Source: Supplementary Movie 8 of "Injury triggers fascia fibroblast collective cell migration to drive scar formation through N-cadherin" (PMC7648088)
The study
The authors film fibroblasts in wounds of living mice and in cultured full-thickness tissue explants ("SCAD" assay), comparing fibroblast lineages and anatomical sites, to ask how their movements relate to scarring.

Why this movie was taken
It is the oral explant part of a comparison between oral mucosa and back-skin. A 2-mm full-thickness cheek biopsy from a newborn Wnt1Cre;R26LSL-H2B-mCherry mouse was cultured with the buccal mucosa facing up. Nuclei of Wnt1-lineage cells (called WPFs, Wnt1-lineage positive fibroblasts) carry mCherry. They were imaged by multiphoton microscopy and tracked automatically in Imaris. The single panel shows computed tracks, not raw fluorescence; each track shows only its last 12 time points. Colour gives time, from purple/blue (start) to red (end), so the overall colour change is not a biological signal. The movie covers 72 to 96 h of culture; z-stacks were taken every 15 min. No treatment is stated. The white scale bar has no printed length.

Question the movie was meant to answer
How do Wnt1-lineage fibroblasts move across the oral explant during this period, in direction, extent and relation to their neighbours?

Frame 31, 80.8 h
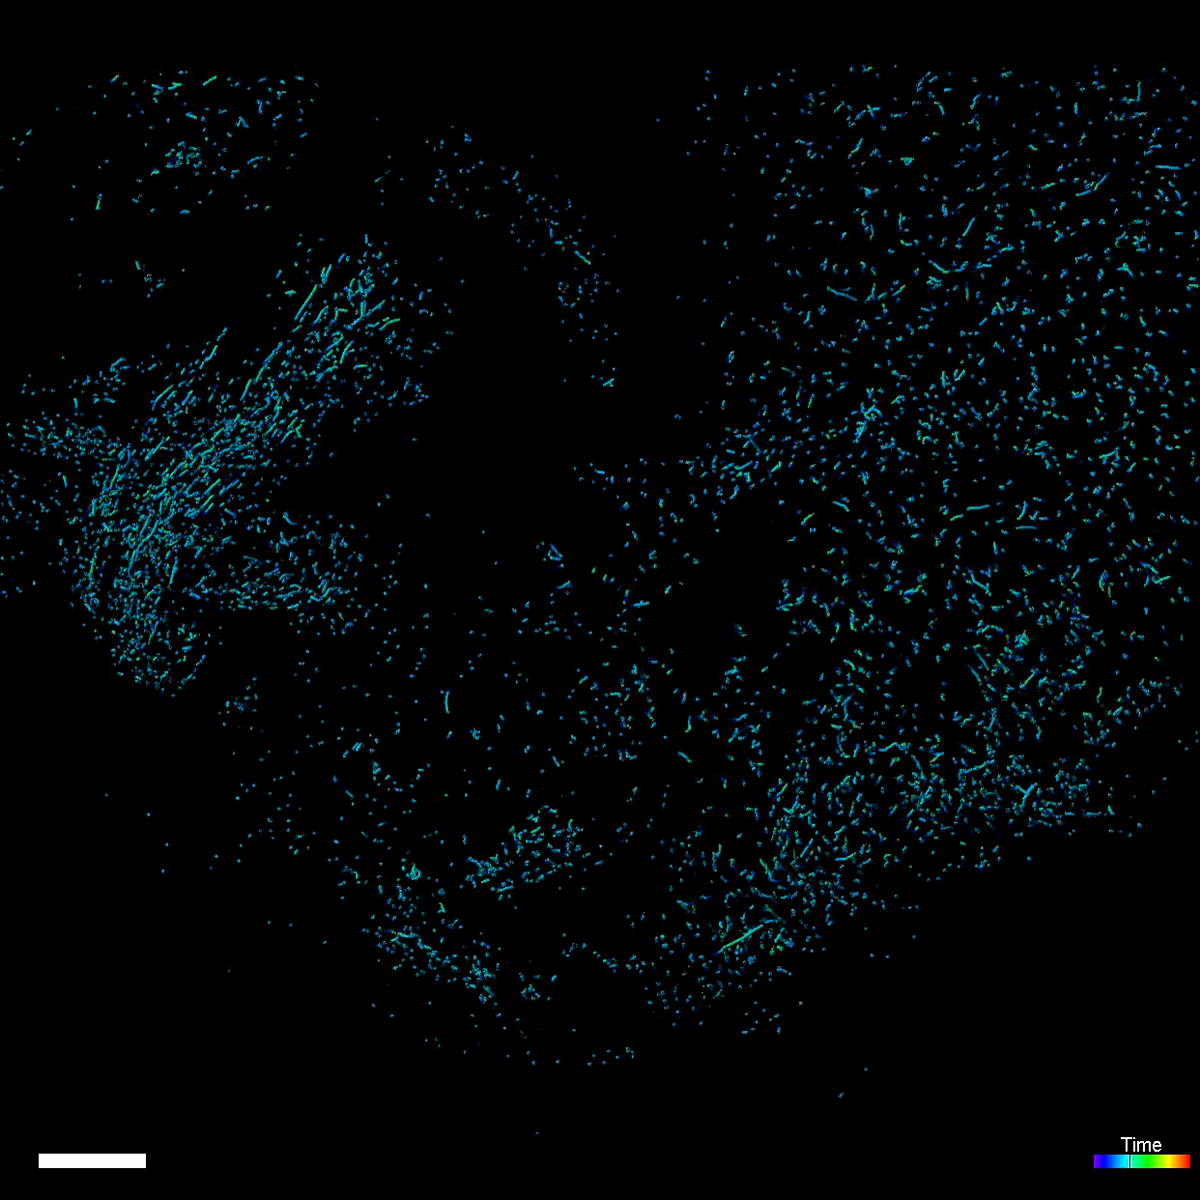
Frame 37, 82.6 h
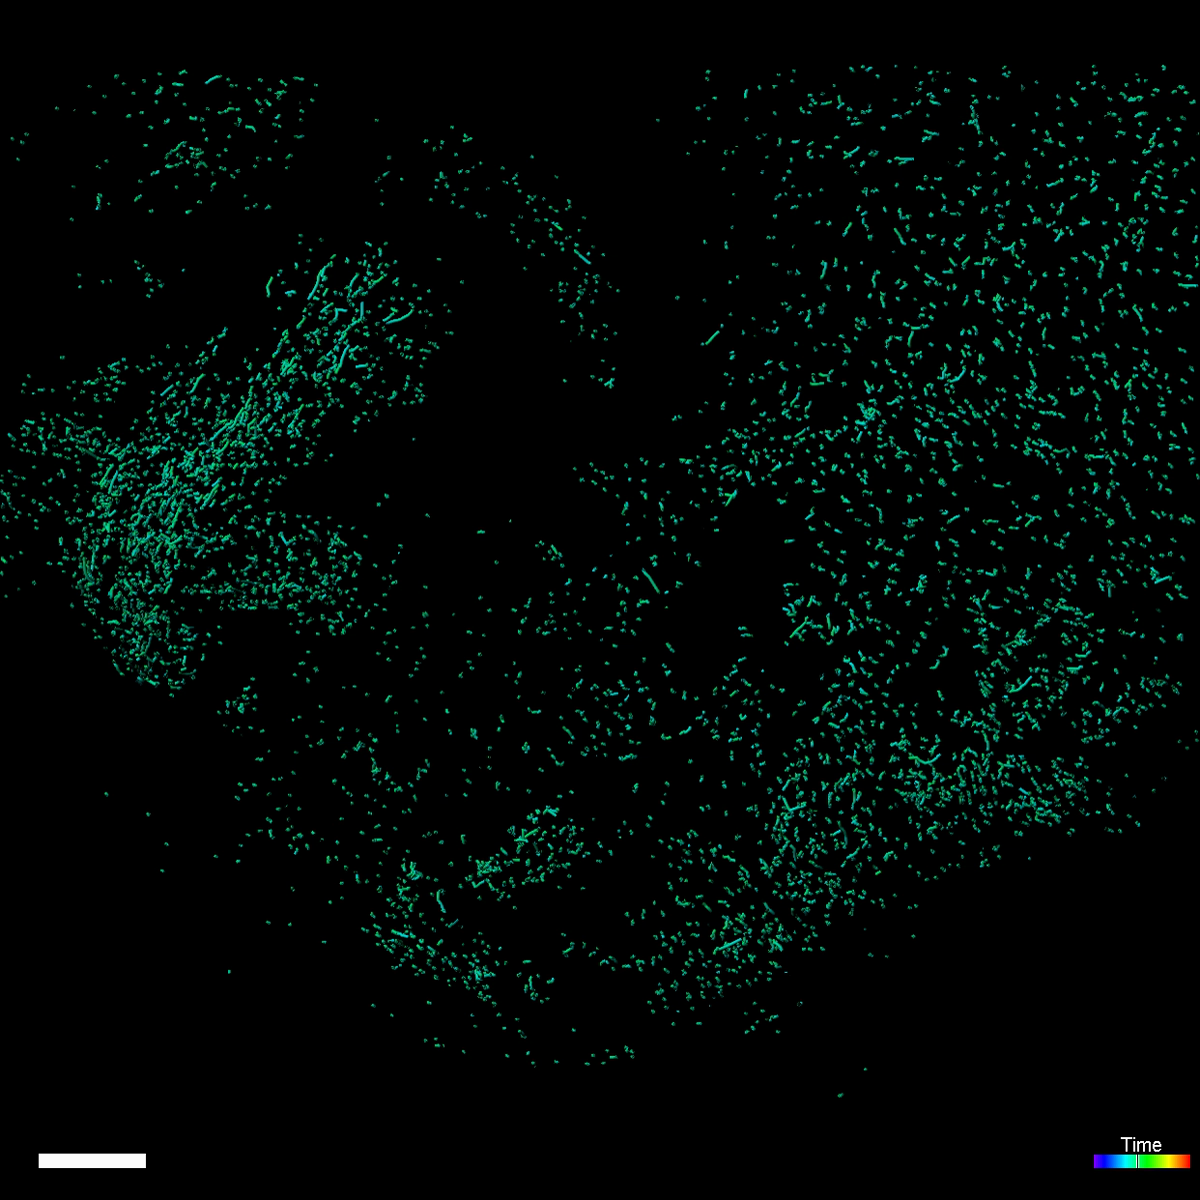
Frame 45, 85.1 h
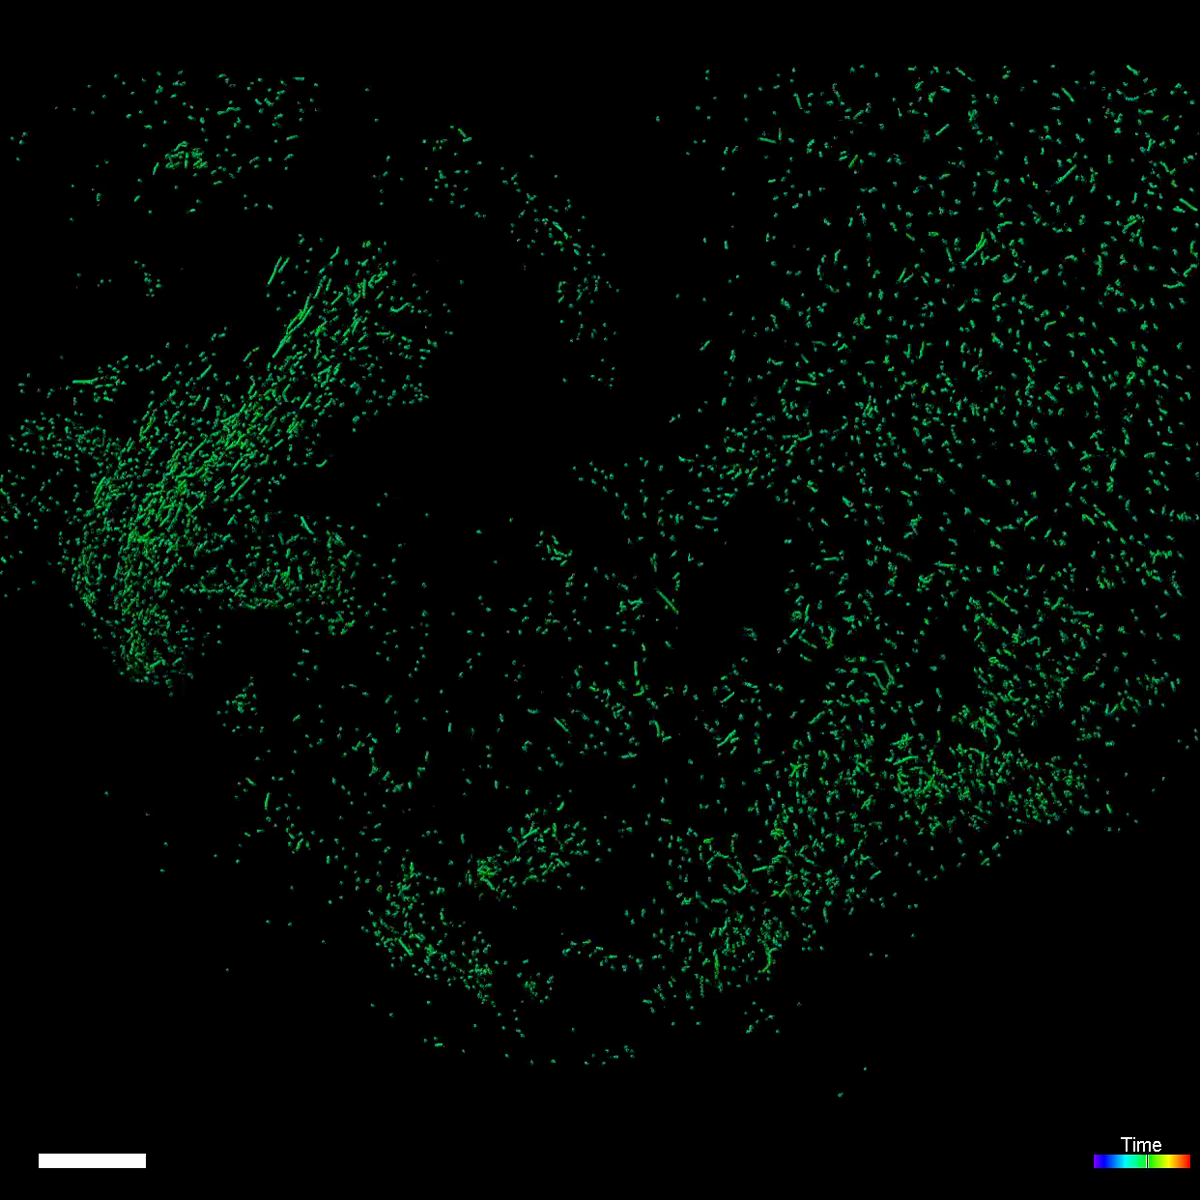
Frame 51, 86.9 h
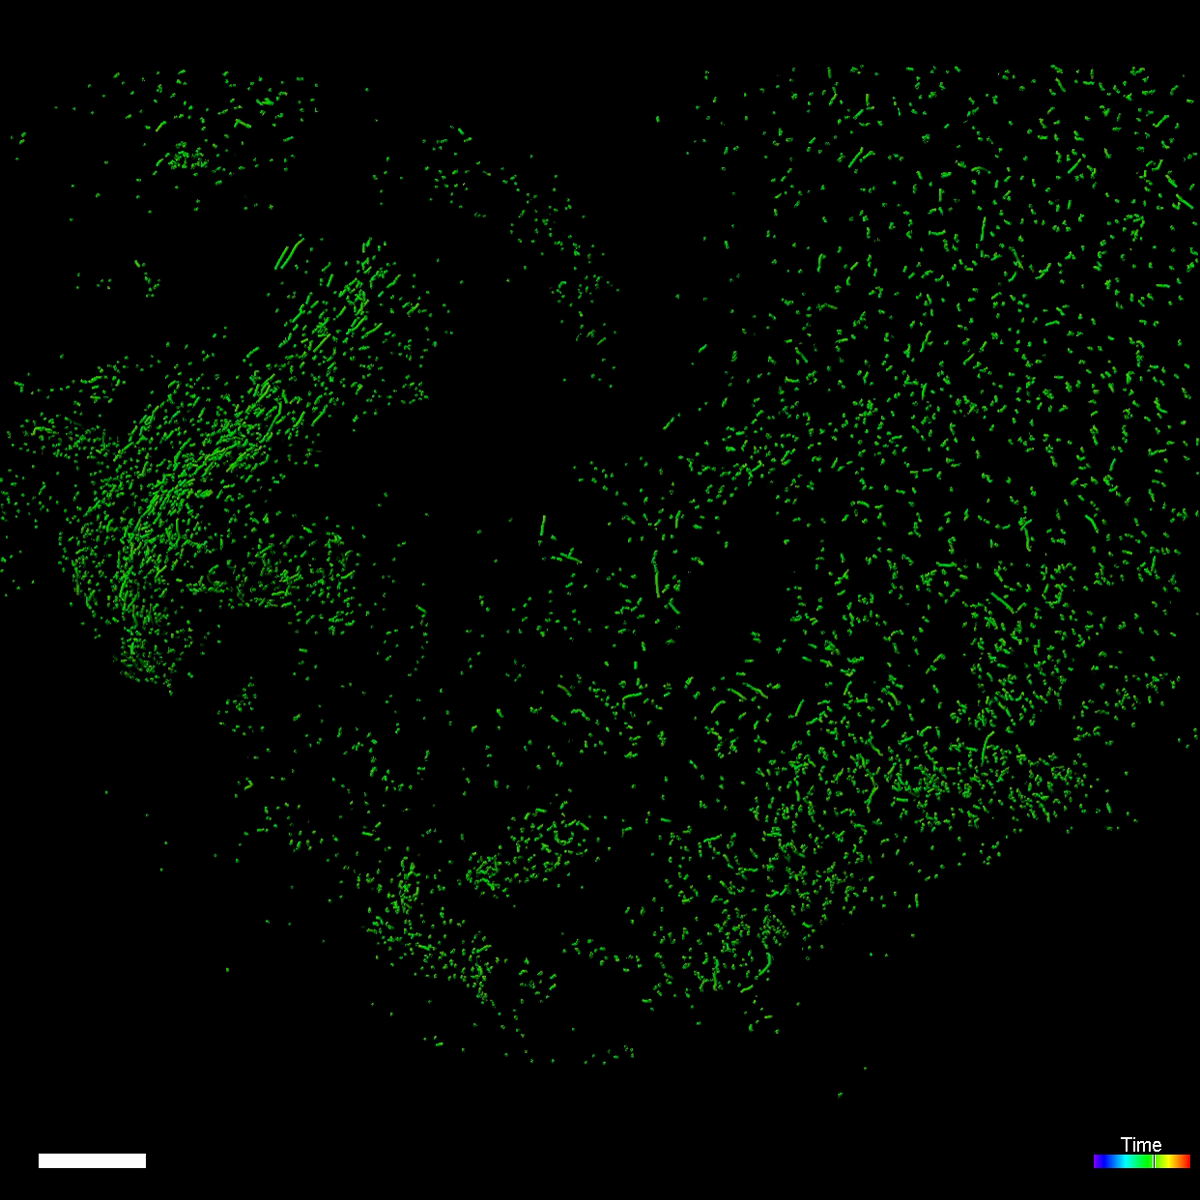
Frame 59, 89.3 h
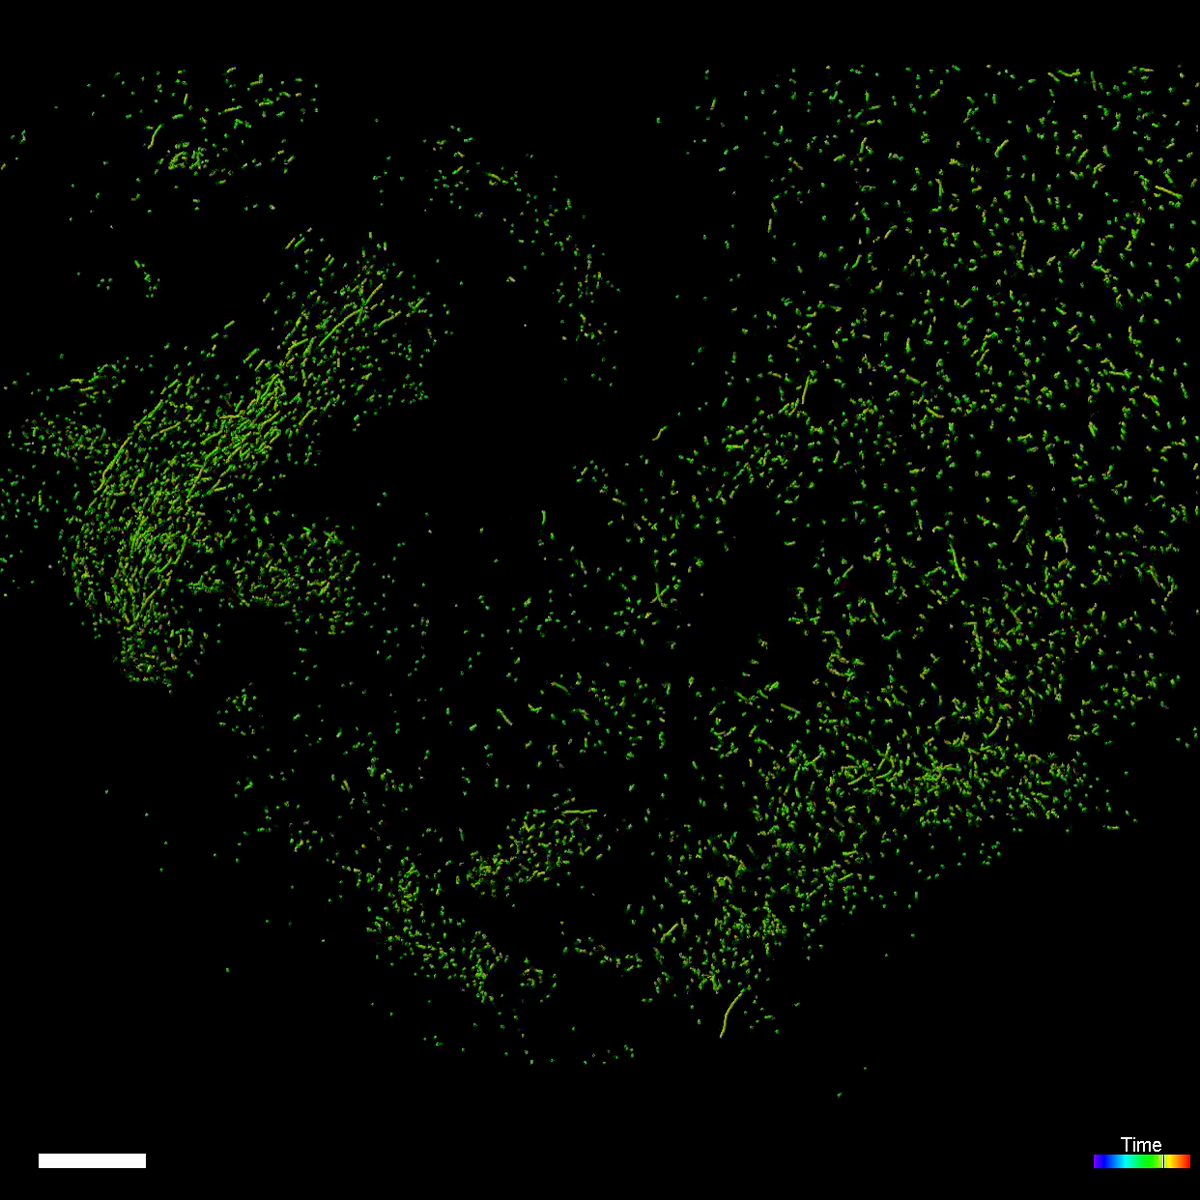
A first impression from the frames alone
The lone margin-bound WPF may have begun its journey hours earlier, or its starting point may be a repeated launch site. The notes date the solo outward run to about 88-91 h. The contact sheets show unusually long tracks in almost the same spot earlier: an oblique one at about 80-82 h and a steeper one at about 85-87 h. The 88-91 h run starts just beyond the second of these. Each successive track lies nearer the free margin (seen). Inference: one cell may make a stop-and-go trek lasting several hours, with its track cut by tracking losses. Alternatively, a local niche repeatedly releases motile cells, for example a loosened matrix edge, a vessel or a nerve end. Either reading changes 'a rare three-hour run' into a persistent invasive behaviour or a hotspot. Neighbours do not follow.

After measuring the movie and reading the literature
Edge runner started earlier; no launch site found
In one cultured piece of mouse cheek, the single cell seen leaving the edge had set off nearly three hours earlier and later turned back, because the tracking software cut its path, while an earlier long track nearby belongs to a different cell.

First, the limits: this is one cell in one explant, seen without depth, with no repeat in another oral explant. Cause and cell type are untested.

The first reader asked whether the lone cell that runs out of the lower margin had really started hours earlier, or whether cells repeatedly leave from the same spot. The sister movie of raw nuclei (Movie 7) answers most of this: same explant, same scale, 64 px offset. Its clock shows 15 min per frame, 20 h in total, so the quoted times are stretched; the 'solo run' is nearer 85-88 h.

The long tracks are real, but three precede the run, not two. An oblique track comes first; a left steep track starts where it ends; a separate right curved track stops just short of the run. With static nuclei subtracted, one bright mover lies on the path in 13 of 13 frames from 43 to 55, across the gap in the automatic track and into the run. It moves at about 7 px per frame, slows to under 3, then speeds up. So the run began by frame 43, 2.75 h earlier than listed. The join at frames 46-47 is its weakest link. The excursion also outlasted the track: the nucleus turned at about frame 65, moved back along the outer side, and nearly stopped. Its parent before frame 43 is unproven.

The oblique track belongs to another nucleus, which comes from the upper right and probably pauses and makes the left steep track. That cell and the runner are visible together in 11 of 11 frames, so one trek joining everything is very unlikely.

A launch site is not supported. Only one bright mover crosses the margin window outward in frames 10-71, and about a quarter of random sites have as many long Imaris tracks nearby. Against this, two of nine tests with my own tracker showed a local excess (p=0.001 and 0.03) and fast cells cluster mildly across the loose tissue; but the site was chosen afterwards, and 3 of the 4 fast cells in the stronger test head inward.

I could not show that tracking breaks at fast steps in general: two of the runner's other fast steps were bridged, and the population test was inconclusive.

The paper calls oral motion stochastic and plots averages; Fig. 3, Supplementary Fig. 7 and the text read do not show this cell. Nearest is PMC10213017, where single adipocyte-lineage cells switch between rest and migration. What is new is only one oral example at an edge.

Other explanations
(1) ONE cell makes all tracks including the oblique one. Against: two nuclei together in 11 of 11 frames 43-53, and the oblique cell was ~50 px to the left before that. Probability 0.05.

(2) REPEATED LAUNCH SITE. For: at the 30-px threshold within 80 px my tracker finds 4 fast cells against 0.58 expected (p=0.001), and at R=120 p=0.03; fast cells also cluster across the loose tissue (20-px pairs p<0.001). Against: the site was chosen afterwards, 9 site tests were run, 7 of 9 are p>0.1, and 3 of those 4 cells move up/inward. Imaris long events within 60/100/150 px: 4/8/11 against 2.0/4.6/8.1 expected; 24/27/52% of random sites do as well, and one cell can contribute several fragments. Only 1 bright mover crosses the margin window outward in frames 10-71 (>40 units, so dim cells would be missed). Probability 0.07.

(3) Identity swap makes a false run. Against for frames 47-65: isolated nucleus in raw images. For the 46-47 join: 0.08.

(4) Drift or floating debris. Against: neighbouring nuclei stay put while it moves, slows and turns. 0.05.

(5) Not a fibroblast (Schwann cell, melanocyte). Untested; Wnt1-Cre marks several skin lineages (abstract PMC10225710). ~0.2.

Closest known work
Nearest opened: PMC10213017: same group's explants, H2B-mCherry and Imaris; adipocyte-lineage cells migrate individually, revert between stationary and migratory states, one relocating 380 um. Same kind of behaviour; differs in lineage (adipocyte), tissue (back skin), and no margin excursion. Left as new: only that one oral Wnt1-lineage cell does this at an edge. Source PMC7648088 (opened): same explant, motion called stochastic; this cell not described. PMC6113774 (opened): live fibroblast nuclei in mouse skin, minimal movement at rest, migration after wounding. PMC6397148 (opened): track fragmentation hides switches in migration mode; same technical point in immune cells. PMC5221804 (abstract only): fibroblasts migrate out of explants, so outward migration is ordinary.

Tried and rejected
Whole-field tracking recovers the runner only from frame 52 and misses the oblique run: counts are lower bounds. First back-trace failed at the 46-47 jump; redone from frame 46 and checked against all movers. The forward trace of the oblique cell stuck on a static nucleus, frames 39-60.

Do tracks generally break at fast steps?: bridged fraction falls from 0.79 (4-6 px, n=1133) to 0.32 (10-13 px, n=79), but the rotated control falls too (0.62 to 0.20) and my own linking errors grow with step size: inconclusive. That test scored the 46-47 step as bridged; the close-up shows a separate static dot at (756,977), close to the step's midpoint, and a dark gap beyond it, so I count the break as real.

Sparse lower-margin survey: 111 tracks, median 4 px, 3 of 111 >=20 px, 0 of 111 >=60 px. It did not recover the runner, so its zero is not evidence of rarity. Movie 9 edge motion: not interpretable. No printed scale; bar 107 px, so values are in px.

